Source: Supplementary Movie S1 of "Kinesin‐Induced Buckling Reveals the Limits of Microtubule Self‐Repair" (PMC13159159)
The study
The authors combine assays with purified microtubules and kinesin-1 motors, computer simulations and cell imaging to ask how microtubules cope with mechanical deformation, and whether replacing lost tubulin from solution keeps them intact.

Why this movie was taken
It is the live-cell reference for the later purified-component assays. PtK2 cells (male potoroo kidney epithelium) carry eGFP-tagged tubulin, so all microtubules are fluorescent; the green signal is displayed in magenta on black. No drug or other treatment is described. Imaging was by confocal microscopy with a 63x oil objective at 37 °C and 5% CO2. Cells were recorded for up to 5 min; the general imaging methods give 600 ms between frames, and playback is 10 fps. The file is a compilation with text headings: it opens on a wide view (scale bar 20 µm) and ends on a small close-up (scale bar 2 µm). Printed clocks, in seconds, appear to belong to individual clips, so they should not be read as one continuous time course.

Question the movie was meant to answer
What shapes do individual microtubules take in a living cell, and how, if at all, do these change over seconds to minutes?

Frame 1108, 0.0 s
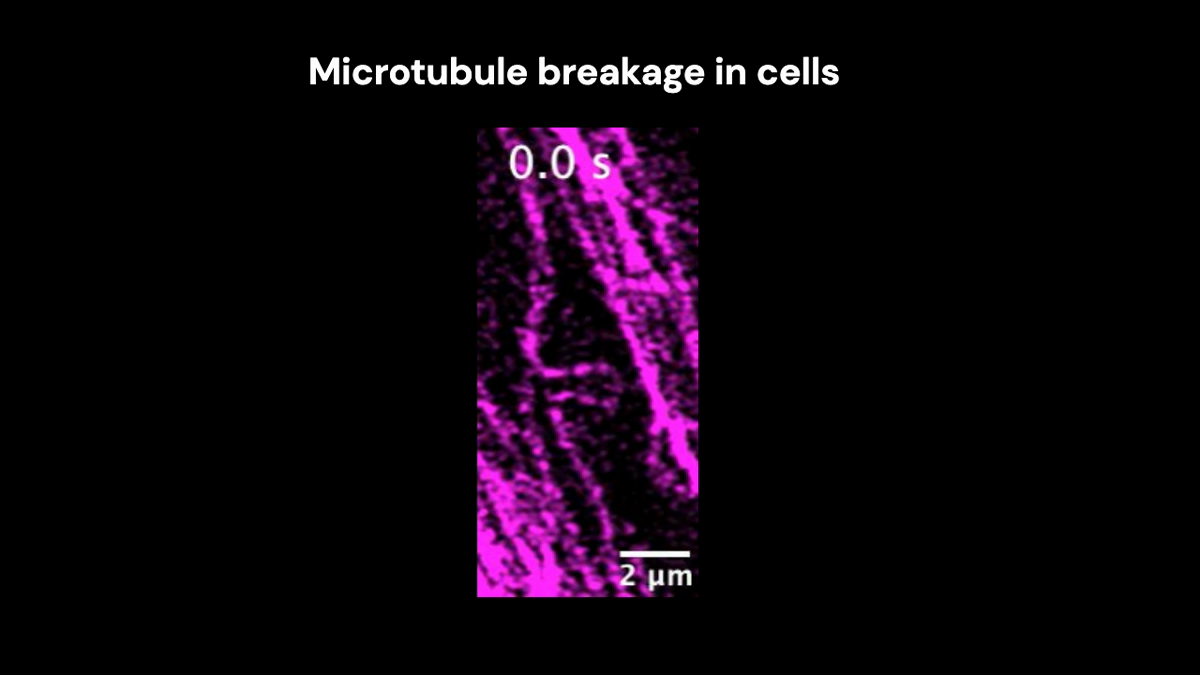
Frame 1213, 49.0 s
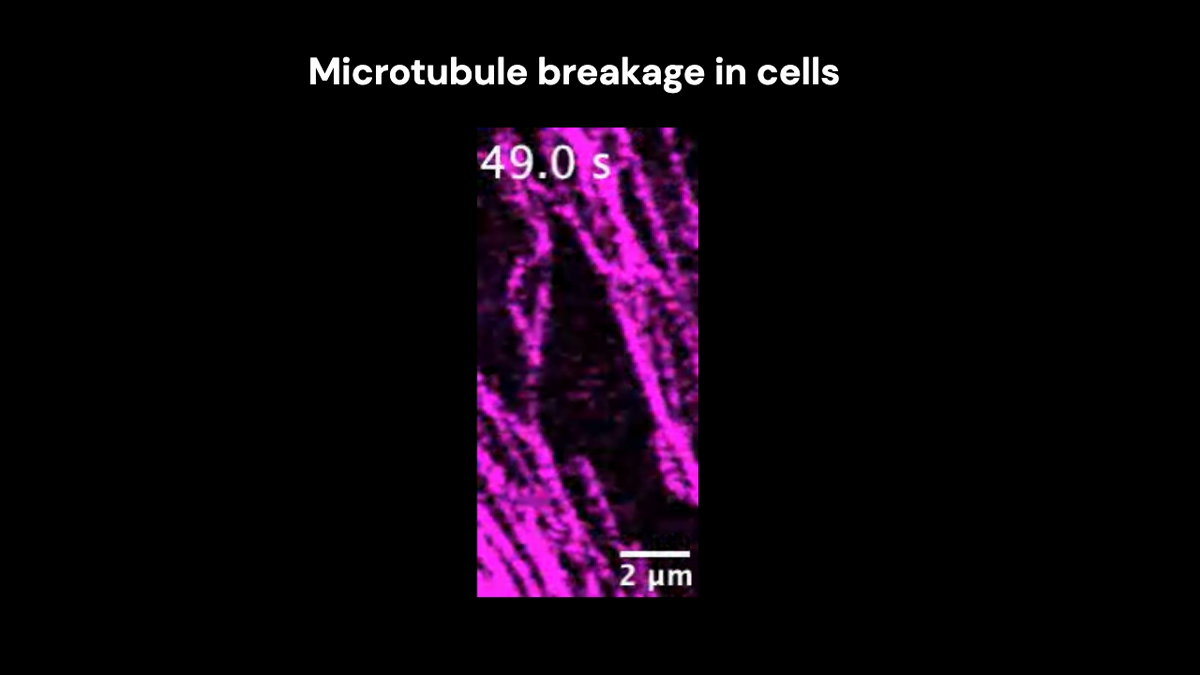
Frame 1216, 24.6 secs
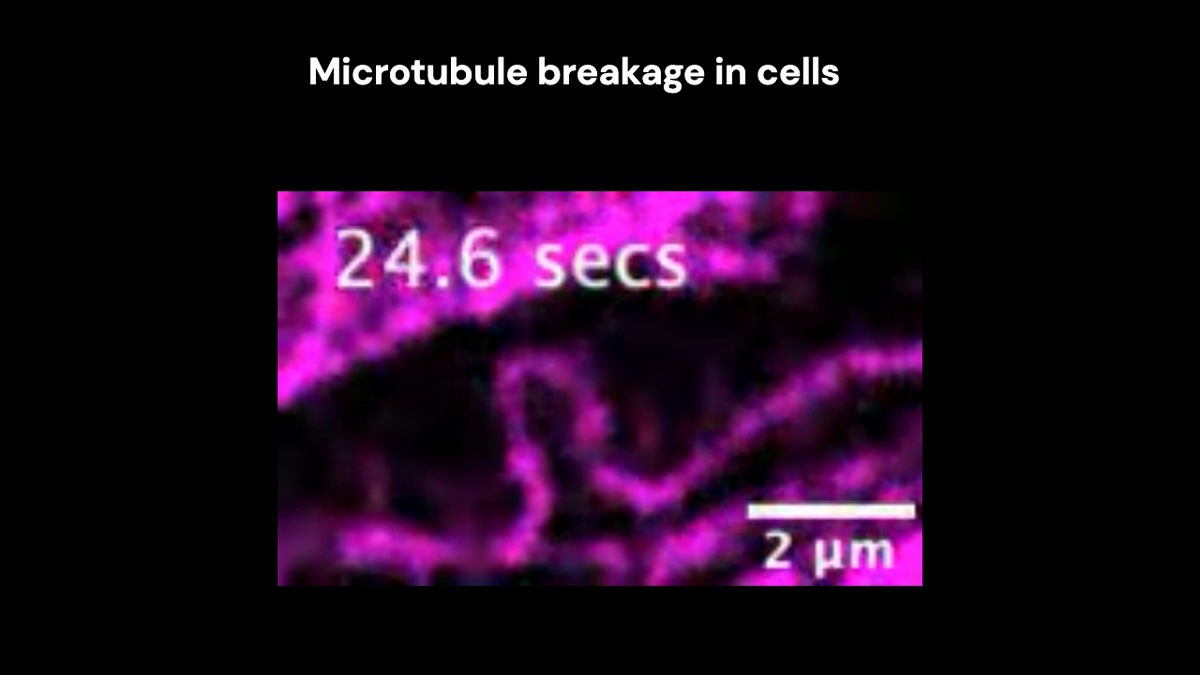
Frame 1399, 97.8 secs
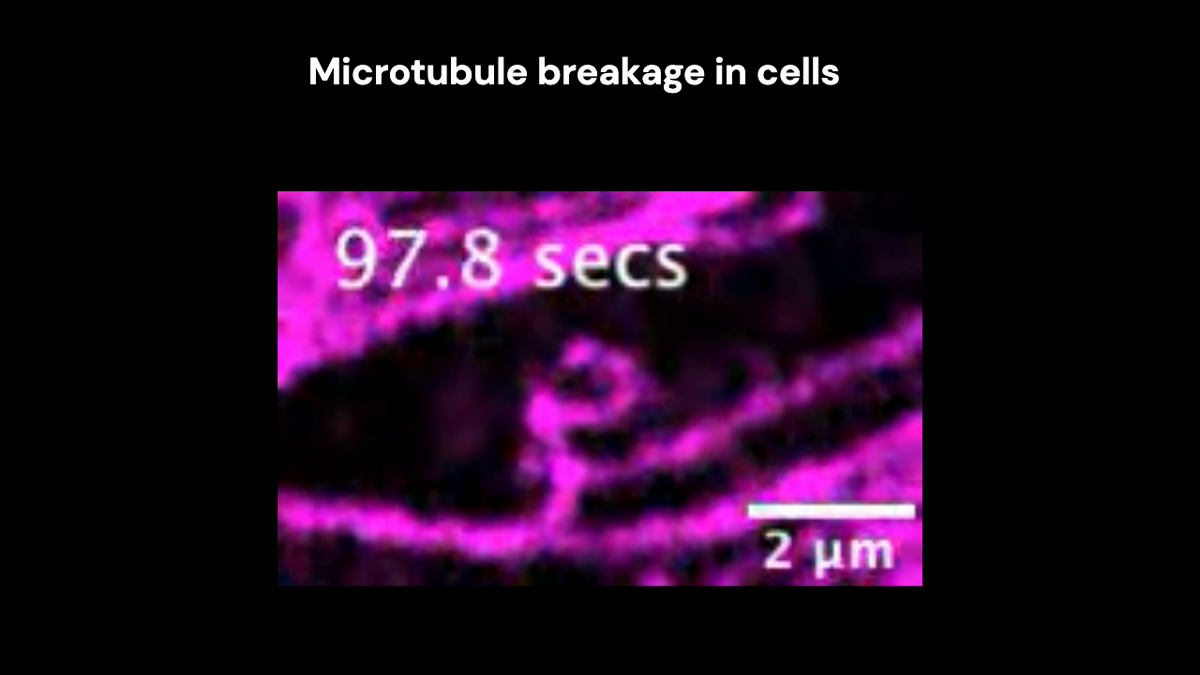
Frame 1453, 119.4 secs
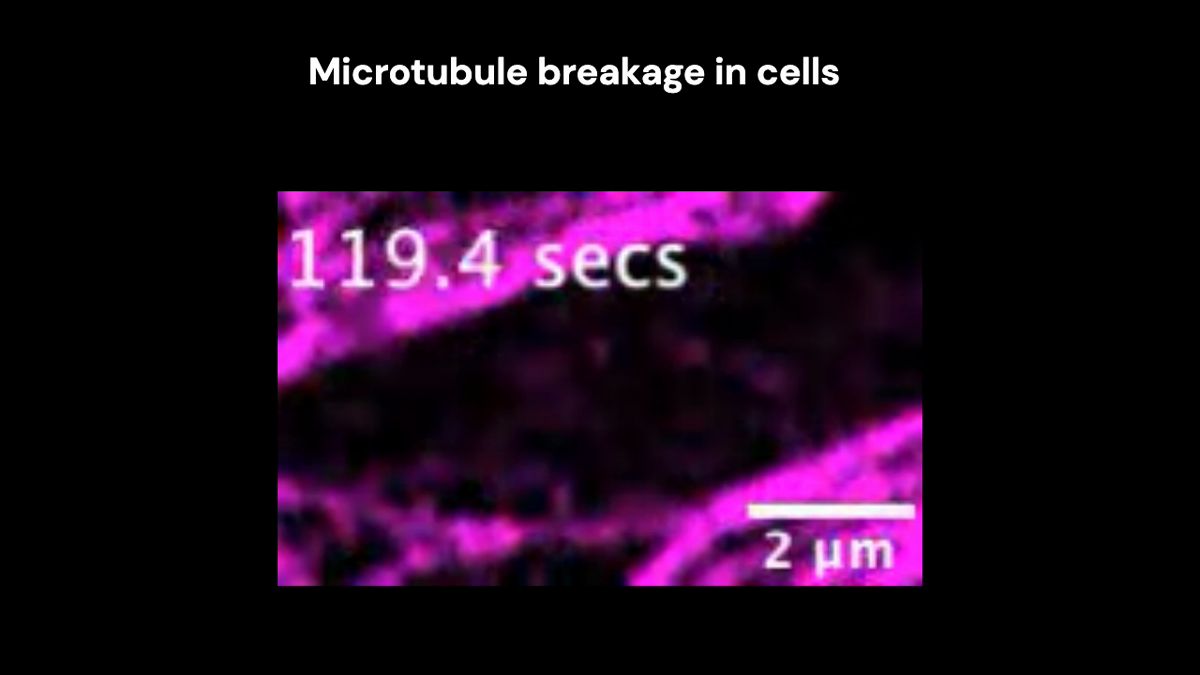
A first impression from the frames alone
A microtubule with an apparent free end stays tightly curled and winds tighter instead of springing straight. Seen: by 102.6 s the former ring is a hook of roughly 0.5 µm radius with an apparent free end, and the notes record it winding into a ring under 1 µm across by 104-105 s. Established: a microtubule with an unloaded end should recoil towards straight well within a second over this length. Inference: something still loads or holds the curled part, such as motors driving the filament forward around a pinned point (as in the spirals of gliding assays) or crosslinks to unlabelled filaments, or else the lattice itself has become curved. Each differs from simple buckling between two anchors and would make curling an active process just before loss. The end may only look free because the continuation tilts out of focus.

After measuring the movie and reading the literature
Shrinking microtubule ring has no proven loose end
In one filament of one cell, a microtubule ring shrinks and then vanishes, but its apparent loose end is no clearer than gaps that came and went earlier in the same loop, so it is best read as a loop that breaks, which the source paper already shows.

First, what could not be tested. Showing that a free microtubule end stays curled in a cell needs a z-stack or an end marker, and showing why needs lattice marks, motor inhibition or a laser cut. The movie has none, and everything below concerns one filament in one cell.

The tightening is seen. The filament begins as a hairpin between two tubulin-rich bands and by about 75 s has closed into a ring on a stem, with a second limb leaving to the right. The ring's radius is about 0.5 µm until 94 s and about 0.3 µm at 105-106 s. The hole shrinks in step, whatever the smoothing, though the final sizes approach the optical limit. The ring then vanishes within about 2.4 s while a bright band in the clip persists.

The free end is not established. In the supposed hook frame, 102.6 s, the ring is closed. At 101.4 s it looks open, but 6 of 21 earlier frames of the same loop had a still weaker point and the ring then reappeared. Two results go against a simple closed loop: a dip between stem and right limb at 103.8-106.2 s, and a hole that fills with blur then. A break in the last seconds before loss therefore remains possible.

The second breakage clip does not repeat the tightening. Its ring fluctuates between about 0.25 and 0.46 µm and is lost after about 40 s, with no clear curled free end. So a free curled end is clear in 0 of 2 cell loops, and steady tightening is seen in 1 of 2.

The best account is a loop held at both sides that narrows, breaks and shortens. The rise in box signal as the loop forms suggests that filament length is drawn in, and the right arm's retreat at roughly 0.7 µm/s (my estimate) suggests shortening. Motors are a reasonable but untested cause. A bent free end would not by itself need a curved lattice: purified filaments on motors form loops and spirals with free ends, and one broken stump stays bent for 16 s.

The source paper shows this loop in Figure 2b(iii) as breakage of a looping microtubule and the second in Figure S3b. Its breakage curvatures for 13 purified filaments reach just over 3 µm^-1, so the curvature here is not exceptional. In other epithelial cells, dynein-driven transport toward pinning points makes bends. What is left as new is a small description: one ring's shrinkage in its final seconds.

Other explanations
1. One limb severed near the stem at about 103.8 s, the ring staying curled about 2.4 s under motor load or crosslinks (about 18%). For: stem-arm dip; a purified stump on motors stays bent for 16 s after its break. Against: similar gaps earlier healed.
2. Loop pulled taut, shrinking and popping out before breakage (about 8%). For: a short stem-arm link without a ring at 108.6 s. Against: signal falls instead of being conserved.
3. Permanently curved lattice (about 2%). Untested; no detached, unloaded curl is seen.
4. Tilt out of focus explains the shrinkage (about 2%). Against: the ring brightens as it shrinks, but no z-stack exists.
The recoil premise cannot be tested here. In the source's Figure 4d one purified filament is much straighter about 2-3 s after its break, whereas the stump in a check stays bent, so a bent end by itself is not diagnostic.

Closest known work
Nearest: PMC13159159 (source, passages and figures opened): same event, shown as a looping microtubule that breaks. Left as new: only the measured shrinkage in the last seconds of one loop.
PMC4790857 (passages opened): LLC-PK1 cells, bends form by dynein-dependent transport of length toward transient pinning points and relax on release. Same class of mechanism; different cells, and no sub-micron ring before loss in the passages read.
PMC12056559 (passages opened): simulated pinned actin filaments on motors form spirals or circles that shrink with motor density. Active curling with a free end, but simulated and not a cell microtubule.
Tried but not in the open collection: PMC3237626, PMC2695801, PMC2139796, PMC3768200. Odde et al. 1999 is cited by the source and was not read.

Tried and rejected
Circle fit at 103.8 s and after 107 s locked onto other structures and was dropped. A column-maximum arm measure picked up the lower bundle and was replaced by connectivity, which is itself low in early frames where the filament is plainly whole and can route through blur, so it cannot date a break. I first wrote that the neighbour loop also narrows; measuring it did not support that, and its hole finder sometimes jumped to other holes. Intensities are display values from a compressed movie, about 2% of box pixels saturated at most, so the signal rise is not a tubulin count. Literature searches for persistent curls after severing found nothing direct and were not exhaustive. Tests that cannot be run: z-stack, speckles, end marker, motor inhibition, laser cut.

